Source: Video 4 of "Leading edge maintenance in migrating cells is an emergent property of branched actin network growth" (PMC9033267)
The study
The authors film crawling human neutrophil-like HL-60 cells at high speed, measure small changes in the shape of the leading edge, and compare them with a computer model of a branched actin network growing against a flexible membrane.

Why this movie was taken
It is an example of a drug-treated cell, to be compared with a 0.1% DMSO control in a separate movie. Latrunculin B (30 nM), which binds and sequesters actin monomers, was in the agarose from the time of overlay; cells were imaged about 45 min after plating. The differentiated cell lies between a fibronectin-coated coverslip and a 1% agarose pad with 1 nM fMLP, at 37 °C. Single panel, phase contrast, 100× objective, no fluorescent marker; the bright rim around the cell is the phase halo. The printed clock runs from 0 to 64 s. Imaging in the study was at 20 Hz; the frame spacing of this file is not stated. Scale bar 5 µm.

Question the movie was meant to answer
What do cell shape and the leading edge look like over time in a migrating cell with less available actin monomer?

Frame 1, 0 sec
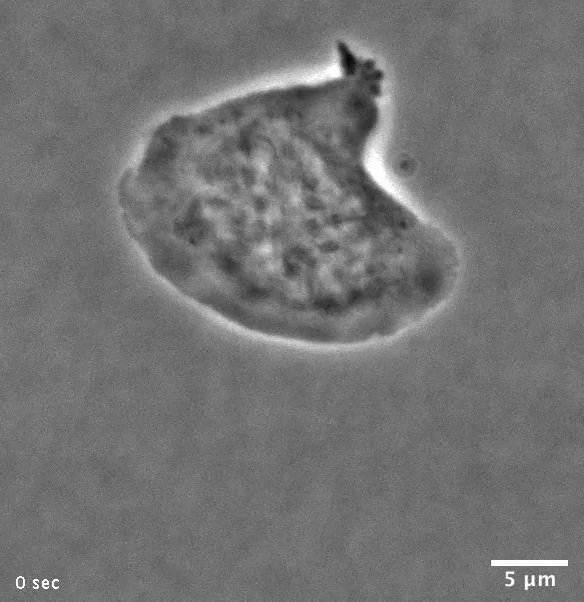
This HL-60 cell, a neutrophil-like crawler squeezed between fibronectin-coated glass and agarose, is already polarised, so 30 nM latrunculin B has left it enough polymerising actin to build a front and a rear. Its probable front is the broad convex margin, where a strip about 2 µm deep excludes the granules and organelles that mottle the cell body, as expected of a lamellipodium packed with actin. Opposite it, the cell narrows into a dark, knobbly tail, probably the uropod with membrane still held to the substrate, beside a concave flank. A single frame cannot show which way the cell travels.

In such cells, fMLP receptors signal through Rac to Arp2/3, which branches new filaments off existing ones; their growing ends push the membrane, while myosin II contracts the rear. Membrane tension and bending resistance oppose the push, so the edge's shape reflects how evenly filaments grow along it. Latrunculin sequesters monomers, which should slow that growth and test whether the front stays smooth and persistent.

At present the front is one continuous arc, with only slight notches near one end and fine scalloping along the opposite side. Whether those irregularities come from the drug needs the DMSO control, and whether they last needs later frames.

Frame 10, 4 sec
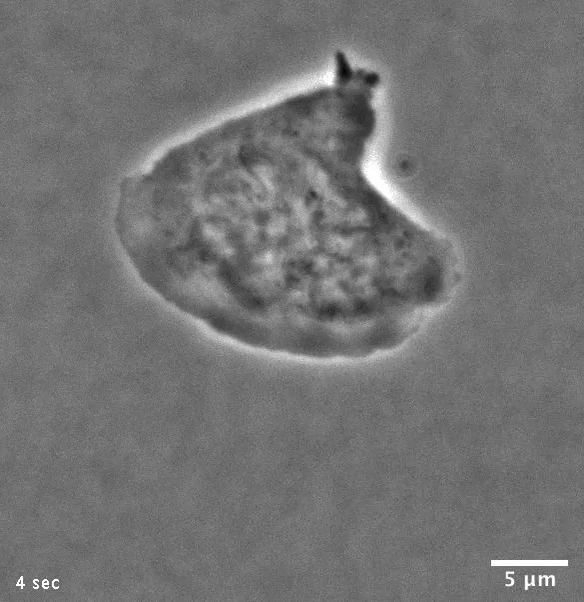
The cell is crawling with its broad convex margin leading, which settles the direction left open earlier: that margin advances almost 1 µm in 4 s, about 0.2 µm/s, while a particle outside the cell stays put, ruling out stage drift. Enough free actin monomer therefore remains to drive protrusion under latrunculin, though only the DMSO control can show whether it is slowed. Granules follow behind the organelle-free strip, as expected if the front is pushed out by actin growth.

The rear moves unevenly. The tail tip is drawn in by roughly 0.6 µm and its knobs bunch together, while the concave flank retracts only about 0.4 µm. The flank between tail and front retracts fastest, by 1.2-1.6 µm, losing its rounded shoulder and pulling straight, probably under myosin II contraction and membrane tension where protrusion has stopped. It leaves a thin, still-protruding lamellipodial corner beyond a sharp step.

The front remains continuous, but the notches and scallops at its end away from that corner are now more distinct, suggesting locally uneven filament growth.

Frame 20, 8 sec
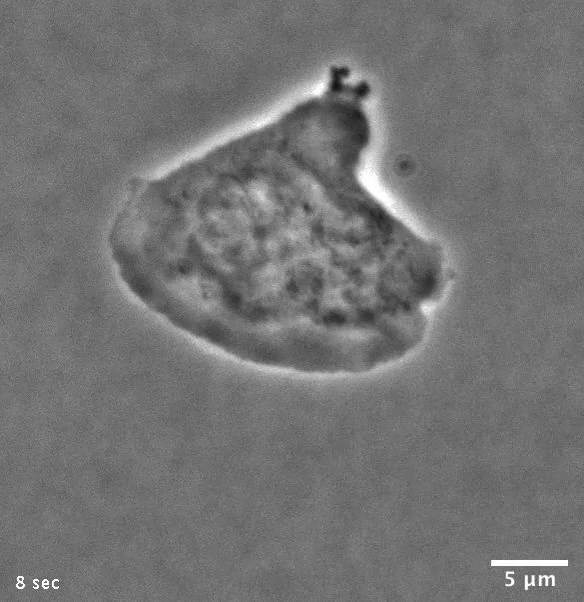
The cell keeps crawling at about 0.2 µm/s, and its rear now keeps pace: the front and the tail tip each move almost 1 µm in 4 s, whereas the tail lagged before. Probably the uropod's attachments are yielding to myosin II contraction. Its outer spike shortens into bead-like knobs, as membrane tethers often do when they slacken, while the tail behind rounds into a smooth lobe.

The scalloped end of the front has resolved into a boundary between two behaviours. Next to the concave flank, the thin margin withdraws by about 1.2 µm and leaves a small remnant outside, while the neighbouring lamellipodium pushes forward, so a sharp notch opens between them. Actin growth has probably fallen below membrane tension and contraction on one side only. At the opposite corner the very tip also thins and folds back.

Between these two failing tips, the front advances by a nearly uniform 0.8-1.0 µm along its whole arc, and fine scallops persist without breaking it up. Protrusion and retraction thus meet at narrow borders, with no gradual fall-off toward the sides.

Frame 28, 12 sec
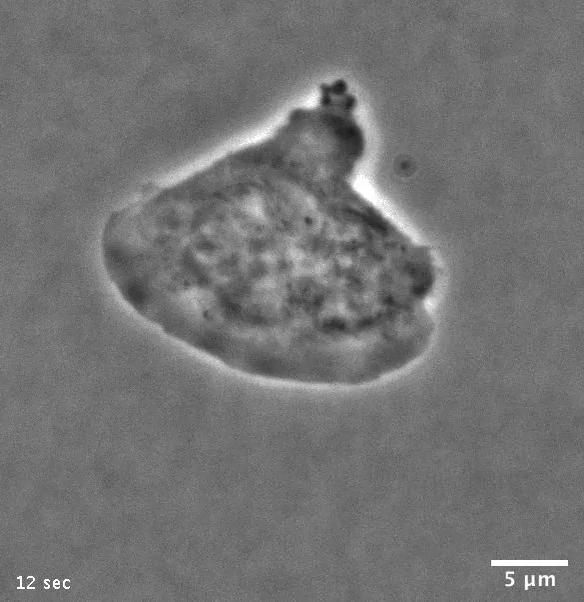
The cell keeps its front-rear coordination, with the middle of the front advancing about 0.8 µm and the tail tip about 0.9 µm in these 4 s. Both ends of the front also push sideways by about 0.5 µm, so the lamellipodium widens. Actin growth therefore still exceeds membrane resistance along nearly the whole arc despite the drug.

The notch beside the concave flank persists. On its rear side the flank margin pulls in by roughly 0.6 µm, while the neighbouring lobe advances until the two are nearly level, which fits a lasting boundary between contraction and protrusion. At the opposite corner, the straight flank retracts past a faint membrane remnant.

Granules trail the front, and the organelle-free strip widens slightly. The uropod narrows, its beads cluster, and dark streaks sharpen under the concave flank, possibly compressed cytoplasm or aligned cortex; phase contrast cannot show whether myosin is there.

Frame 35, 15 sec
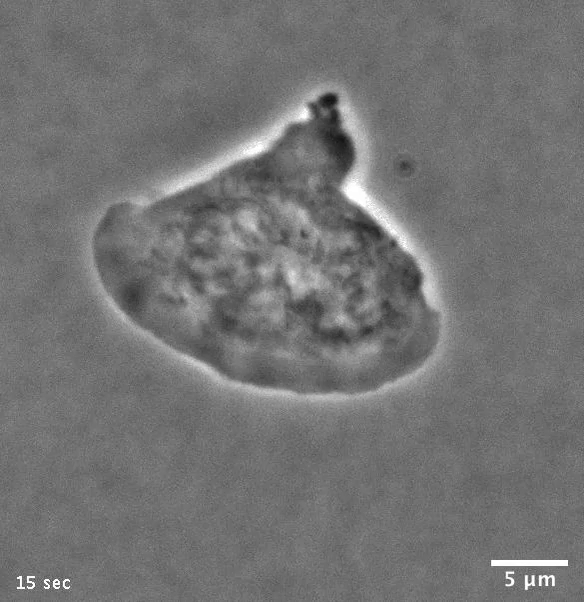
The cell now retracts its rear slightly faster than it advances its front: the tail tip is drawn in by about 0.9 µm in 3 s, against about 0.65 µm for the middle of the front. The bead cluster follows the uropod, so it is carried along rather than anchored to the substrate, probably by myosin II-driven contraction.

Both ends of the lamellipodium keep spreading sideways by about 0.5 µm while the flanks behind them withdraw. At the straight flank, the corner now pushes outward and slightly rearward as a rounded, granule-free lobe, so its earlier folding was temporary. Beside the concave flank, the rear-side bulge pulls in by roughly 0.8 µm and loses its ragged remnant. The former notch becomes a step, with the lamellipodium on the outside.

Sharper steps at both ends suggest that protrusion and contraction remain separate under the drug. Granules keep pace with the middle of the front, where shallow scallops persist without deepening, as expected if membrane tension limits local excess growth.

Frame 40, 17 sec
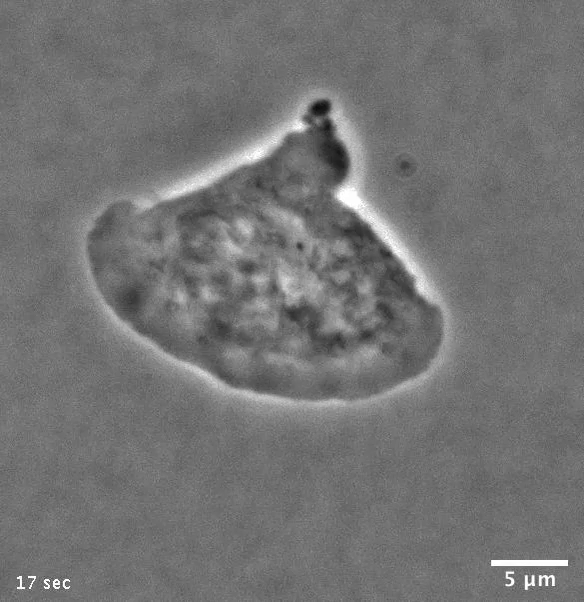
The cell is now clearing its rear more than adding to its front. The middle of the front gains about 0.5 µm in 2 s, its usual pace, while the bulge on the margin beside the concave flank retracts by roughly 0.7 µm and flattens into an almost straight edge. Retraction there stops at the lamellipodial corner, which holds its place and edges slightly outward. Contraction therefore still has a sharp limit at actin-driven protrusion, and the other end of the front also spreads by about 0.4 µm.

The body of the uropod advances slightly more than its terminal beads, leaving them on a more distinct, narrow neck. This qualifies my last note: the beads are pulled along but lag a little, perhaps from residual adhesion or because membrane is being drawn out.

One dark granule in the cell body moves forward about 0.8 µm, possibly pushed by contraction. Scallops along the middle of the front have softened rather than grown, consistent with bent membrane limiting uneven filament growth.

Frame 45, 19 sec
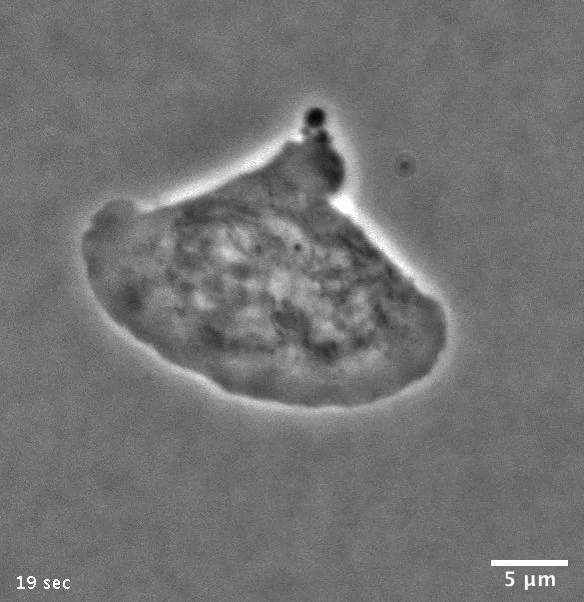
The cell keeps shortening from front to rear and spreading sideways. Its uropod advances about 0.6 µm in 2 s, against roughly 0.4 µm for the middle of the front, while the lamellipodium widens by about 0.5 µm, mostly at the lobe beside the straight flank. Rear contraction is probably outpacing forward protrusion, though actin growth still drives the lateral ends outward.

Beside the concave flank, the lamellipodial corner also extends about 0.3 µm rearward and blunts the step, so the boundary between protrusion and contraction can shift. The opposite lobe develops small notches along its outer margin, possibly from locally uneven actin growth.

The terminal bead rounds up and now keeps pace with the uropod, which weakens the idea of residual adhesion. A small dark granule ahead of the uropod barely moves as the rear approaches it, and dark streaks sharpen parallel to the straight flank, perhaps as contraction compresses or aligns the cytoplasm there.

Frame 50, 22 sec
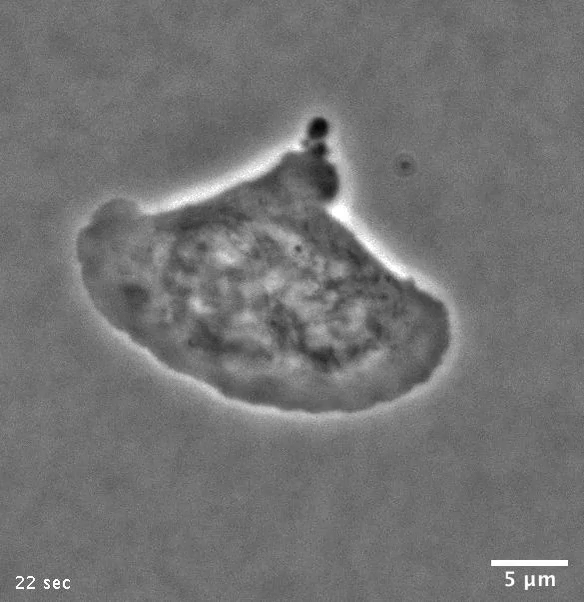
The cell keeps retracting its rear faster than it advances its front: the uropod shoulder moves in by roughly 0.7 µm in 3 s, against about 0.35 µm for the middle of the front, which is now creeping forward more slowly than at the start. Lateral spreading continues undiminished, at about 0.3 µm per end, so the cell grows wider while its forward push weakens. Membrane tension rising as the cell stretches could do this, or a fixed pool of monomer shared along a longer front.

Both flanks bow inward between the uropod and the lamellipodial corners, including the formerly straight one. This suggests a contractile, tense margin pulled between firmer ends, probably cortical myosin II and membrane tension. On the side with the original concave flank, the retracting edge leaves a small knob at the corner and resharpens the step, so the blunting I noted was temporary.

The terminal bead moves in with the uropod, but the bead behind it becomes rounder and more separate, possibly as tension thins and pearls the membrane between them. The small granule ahead of the uropod stays almost still, so contraction is not sweeping all cytoplasm forward. Leading-edge scallops remain shallow.

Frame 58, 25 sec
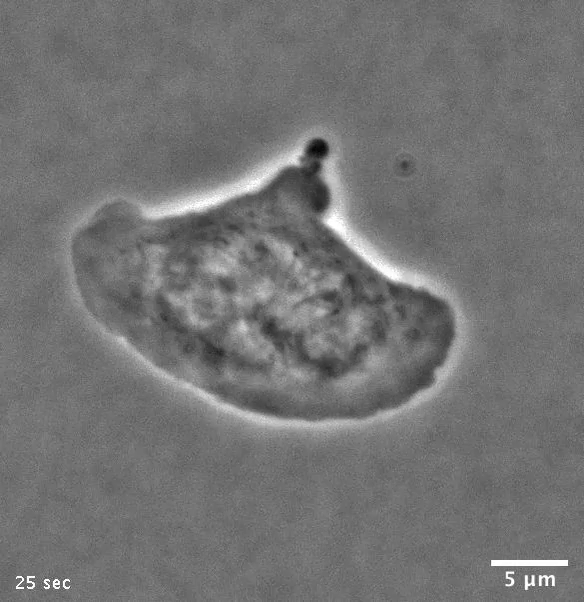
The cell keeps gathering in its rear faster than it extends its front: the uropod shoulder advances about 0.9 µm in 3 s, against roughly 0.5 µm for the middle of the front. The terminal bead moves furthest, about 1.3 µm, and closes on the bead ahead of it. The neck that was pearling is therefore shortening again, as if slack or stretched membrane were being taken up rather than drawn out.

The lamellipodium still spreads by 0.3-0.4 µm at each end, so actin growth has not stalled there. On the original concave side, the flank pulls in and absorbs the small knob, smoothing the step again; this corner is repeatedly remodelled. Dark granules also enter the previously clearer lobe on that side, possibly carried by cytoplasm displaced from the shortening rear.

Near that end of the front, one notch sharpens, suggesting locally lagging actin growth, while the middle of the arc stays smooth.

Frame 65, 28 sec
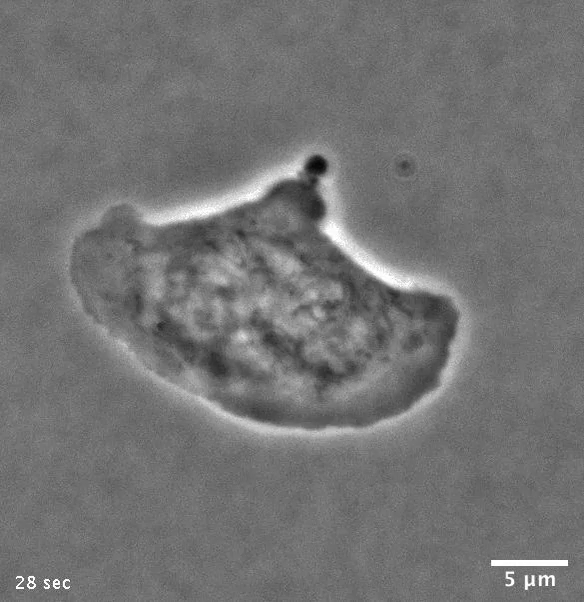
The cell keeps drawing in its rear faster than it extends its front, but its two lateral ends now behave differently. The uropod shoulder advances about 0.9 µm in 3 s and the terminal bead about 1.1 µm, against roughly 0.55 µm for the middle of the front. The bead closes further on the uropod as the smaller bead between them shrinks, supporting uptake of slack membrane.

Lateral spreading nearly stops at the lobe beside the formerly straight flank. This lobe turns steadily paler, so it is probably thinning, and its front margin becomes finely ragged while its rear bulge narrows to a small knob. Actin growth there may only just balance membrane tension, or the lobe may be losing cytoplasm to the body; monomer shortage is possible, but needs the control.

The opposite end still spreads about 0.3 µm. Its corner becomes more pointed as the flank behind bows inward, again setting contraction directly beside protrusion. The notch I noted there softens into shallow scallops, so local lag in growth recovered within seconds.

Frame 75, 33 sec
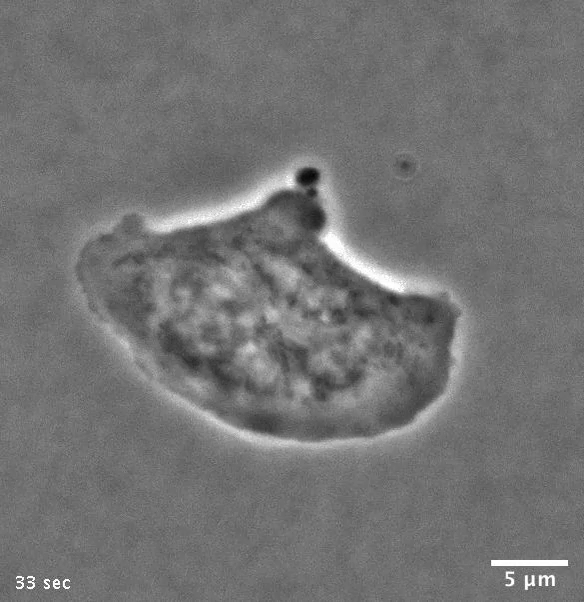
The cell stops spreading sideways and its rear no longer outruns its front: over 5 s the uropod shoulder moves in about 0.65 µm and the middle of the front gains about 0.7 µm, so the front keeps the slower pace of the last 10 s while retraction drops by more than a third. Rear contraction has probably eased, or now meets more resistance.

The pale lobe beside the formerly straight flank changes most. A dark streak of cytoplasm first pushes into it, then its outer edge withdraws by about 0.4 µm and its rear knob is drawn in. Protrusion there has probably fallen below membrane tension and contraction, and returning cytoplasm argues against continued thinning. Its front margin stays ragged.

At the opposite corner, spreading stalls too, with small knobs and notches forming, while the middle of the arc remains smooth. Irregularity thus concentrates where protrusion is failing, though a drug effect needs the control.

The small bead on the tail is distinct again, so its earlier shrinkage was not full absorption.

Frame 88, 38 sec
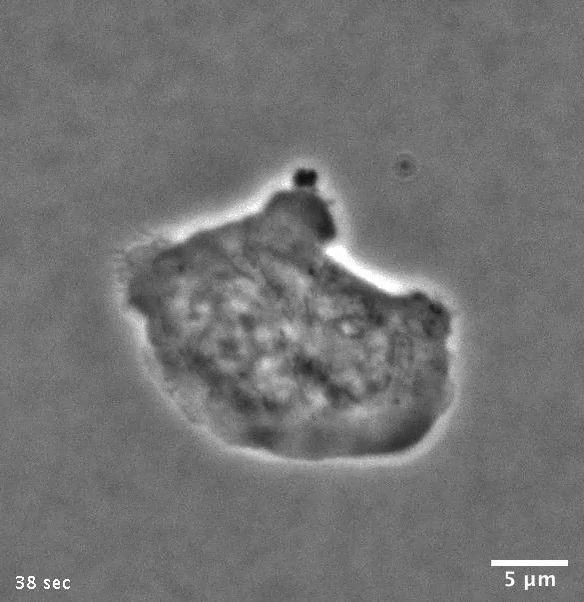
The cell is pulling in its failing lateral lobe beside the formerly straight flank while continuing to advance its front. The lobe's outer edge withdraws slowly at first, then accelerates, for a total of about 3 µm in 5 s. Fine spikes fan out from a thin, pale fringe outside the denser body, probably retraction fibres, where membrane still adheres to fibronectin after the actin behind it has contracted or collapsed. Lost protrusion here probably lets cortical contraction and membrane tension take over. Monomer shortage could contribute, but only the control can test that.

The middle of the front gains about 1.2 µm, slightly faster than before, so failure at one end does not stall the rest. The front also bulges beside the original concave flank, although the rear corner there withdraws and gathers dark knobs.

The uropod tip and beads hardly advance, extending the recent slowing; the uropod instead broadens toward the concave flank, possibly with displaced cytoplasm. Retraction has thus shifted from tail to side.

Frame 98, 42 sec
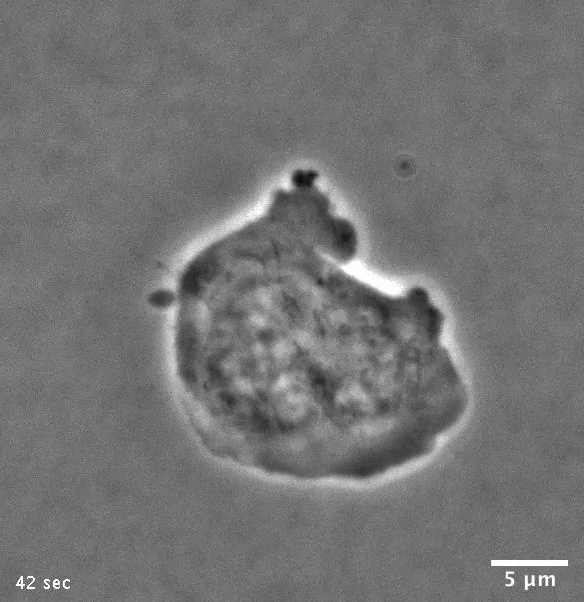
The cell is finishing collapse of its failed lateral lobe and biasing protrusion toward the opposite end, probably beginning to turn. The lobe's edge withdraws a further 3 µm or so in 4 s, becoming a smooth, rounded margin backed by dark, probably thickened cytoplasm. Most of the spikes vanish, while an oval bead about 1.5 µm long emerges outside the edge. The bead enlarges and trails the cell inward, as if still joined by a membrane tether that is gathering cytoplasm, though phase contrast cannot resolve the link.

The middle of the front advances about 1.2 µm, its fastest pace so far, as might follow if losing the lobe relaxes membrane tension or frees monomer; its far end pushes outward by roughly 0.9 µm into a blunt point, while the knobby corner behind it retracts. The front arc now has shallow undulations and a sharper notch near that point, suggesting less even actin growth.

The uropod tip stays put, but its side keeps swelling over the concave flank, by up to 1.5 µm, into a smooth, dark knob, perhaps a bleb driven by contractile pressure.

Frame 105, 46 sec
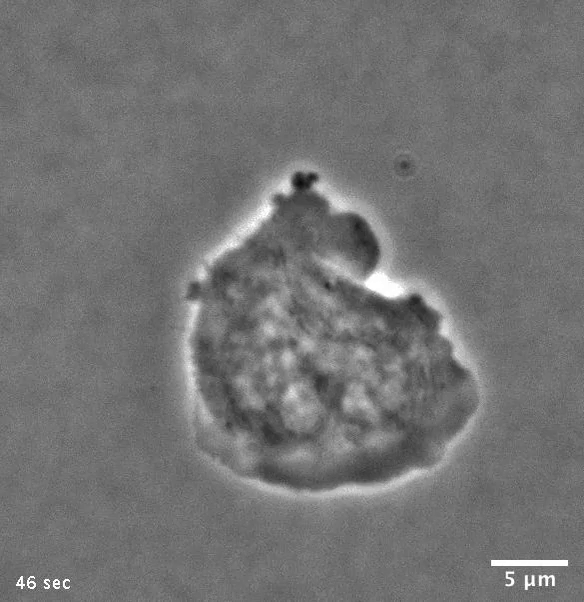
The cell is finishing its side retraction while contractile pressure appears to find a new outlet at the uropod. There the smooth knob over the concave flank grows about 1.5 µm outward in 4 s, accelerating in the last second, and fills with few granules. This strengthens the bleb reading: membrane detached from the cortex, or a weakened cortex, could let pressurised cytoplasm push out. The uropod tip stays nearly still, so pressure there is not producing rear advance.

The collapsed side now withdraws about 1.4 µm, and its upper part, nearest the uropod, has slowed to about half its earlier pace, while its dark patch of cytoplasm fades. The outlying bead catches up by about 2 µm and shrinks against the margin, supporting a tether that is pulling it in and perhaps draining it. Near the front, a thin, granule-free fringe holds its place as the body withdraws from it.

Protrusion still advances the middle and the far point by roughly 0.7-0.8 µm each, continuing the sideways bias, while the knobby corner behind the point flattens inward.

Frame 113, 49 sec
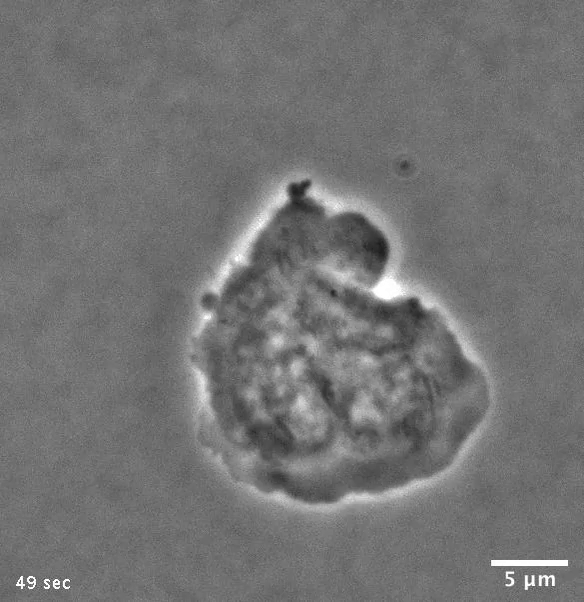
The cell moves from side collapse back to rear retraction as the uropod swelling loses speed. The swelling extends only about 0.5 µm in 3 s, most of it in the first second, and its surface stays round and smooth. Slowing fits a bleb regaining cortex or running short of pressure, though phase contrast cannot separate these. At the same time the uropod tip and beads, nearly still before, move in by roughly 0.6 µm, and the flank beside the outlying bead withdraws about 1 µm. That bead follows but stays distinct and round, so my suggestion that it was draining now looks weaker.

Actin growth still advances the middle of the front and the far point by about 0.7 µm each. Protrusion spreads rearward from that point: the margin behind it pushes outward and its notch fills. The thin fringe on the collapsed side becomes ragged and lags, leaving a step beside the advancing front, where a shallow lobe and notch have also formed, probably from uneven filament growth.

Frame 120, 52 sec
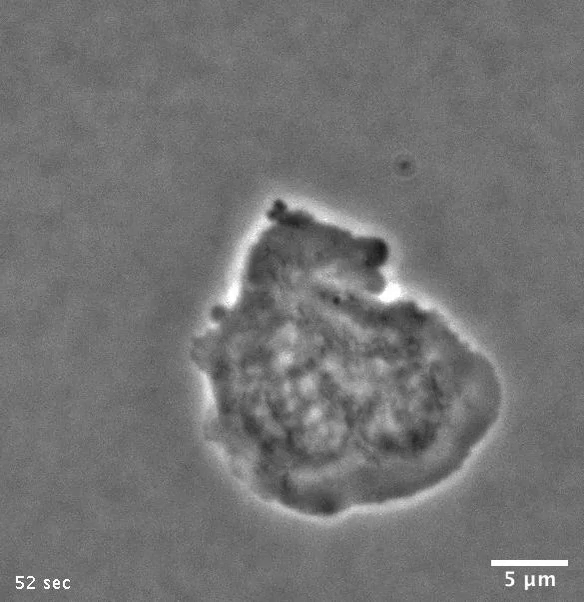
The cell is losing its bleb-like swelling and resuming fast rear retraction. The swelling's rear surface pulls in by about 1.5 µm in 3 s while its outer end barely moves, so the smooth dome shrinks steadily to a small dark knob, with a second, paler knob beside the cleft. Rebuilt cortex contracting under myosin II could do this, but blebs usually take 1-2 min to retract (PMC4632591). The speed here fits as well a swelling that drains and is pulled flat as the whole tail is drawn in; phase contrast cannot show the cortex.

The uropod tip and beads move forward about 1.3 µm and swing a similar distance away from the swelling, and the margin between them straightens, as if under tension. The flank beside the outlying bead indents, while a pale lobe just ahead lags, perhaps held by residual adhesion.

Actin growth advances the middle of the front by about 0.8 µm. The far point gains about 0.7 µm and rounds into a smooth arc, but the notch in the front persists beside its advancing lobe, so uneven growth there lasts for seconds.

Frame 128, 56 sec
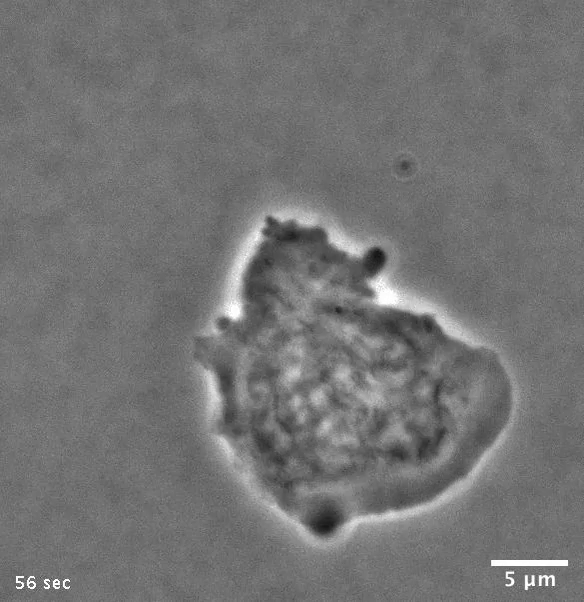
The cell is bulging locally at its front while it keeps clearing its rear. The lobe beside the persistent notch swells steadily into a dark, smooth, rounded knob, probably thicker than the lamellipodium around it. It advances about 1.4 µm in 4 s, roughly double the neighbouring front. This could be a pressure-driven bleb where cortex or membrane attachment is weak, or an actin-rich ruffle; phase contrast cannot decide, and a drug effect needs the control.

At the uropod, the tip and adjoining margin retract about 1 µm and the margin turns ragged. The dark remnant of the swelling lags, becoming a bead on a narrow neck, while the paler knob shrinks to a spike. Retraction thus leaves some membrane and cytoplasm behind rather than absorbing it all.

On the collapsed side, the pale lobe stays put and turns angular as neighbouring margin withdraws, strengthening the residual-adhesion idea. At the opposite end, the lamellipodium spreads about 0.8 µm while the flank behind retracts, restoring a step between protrusion and contraction.

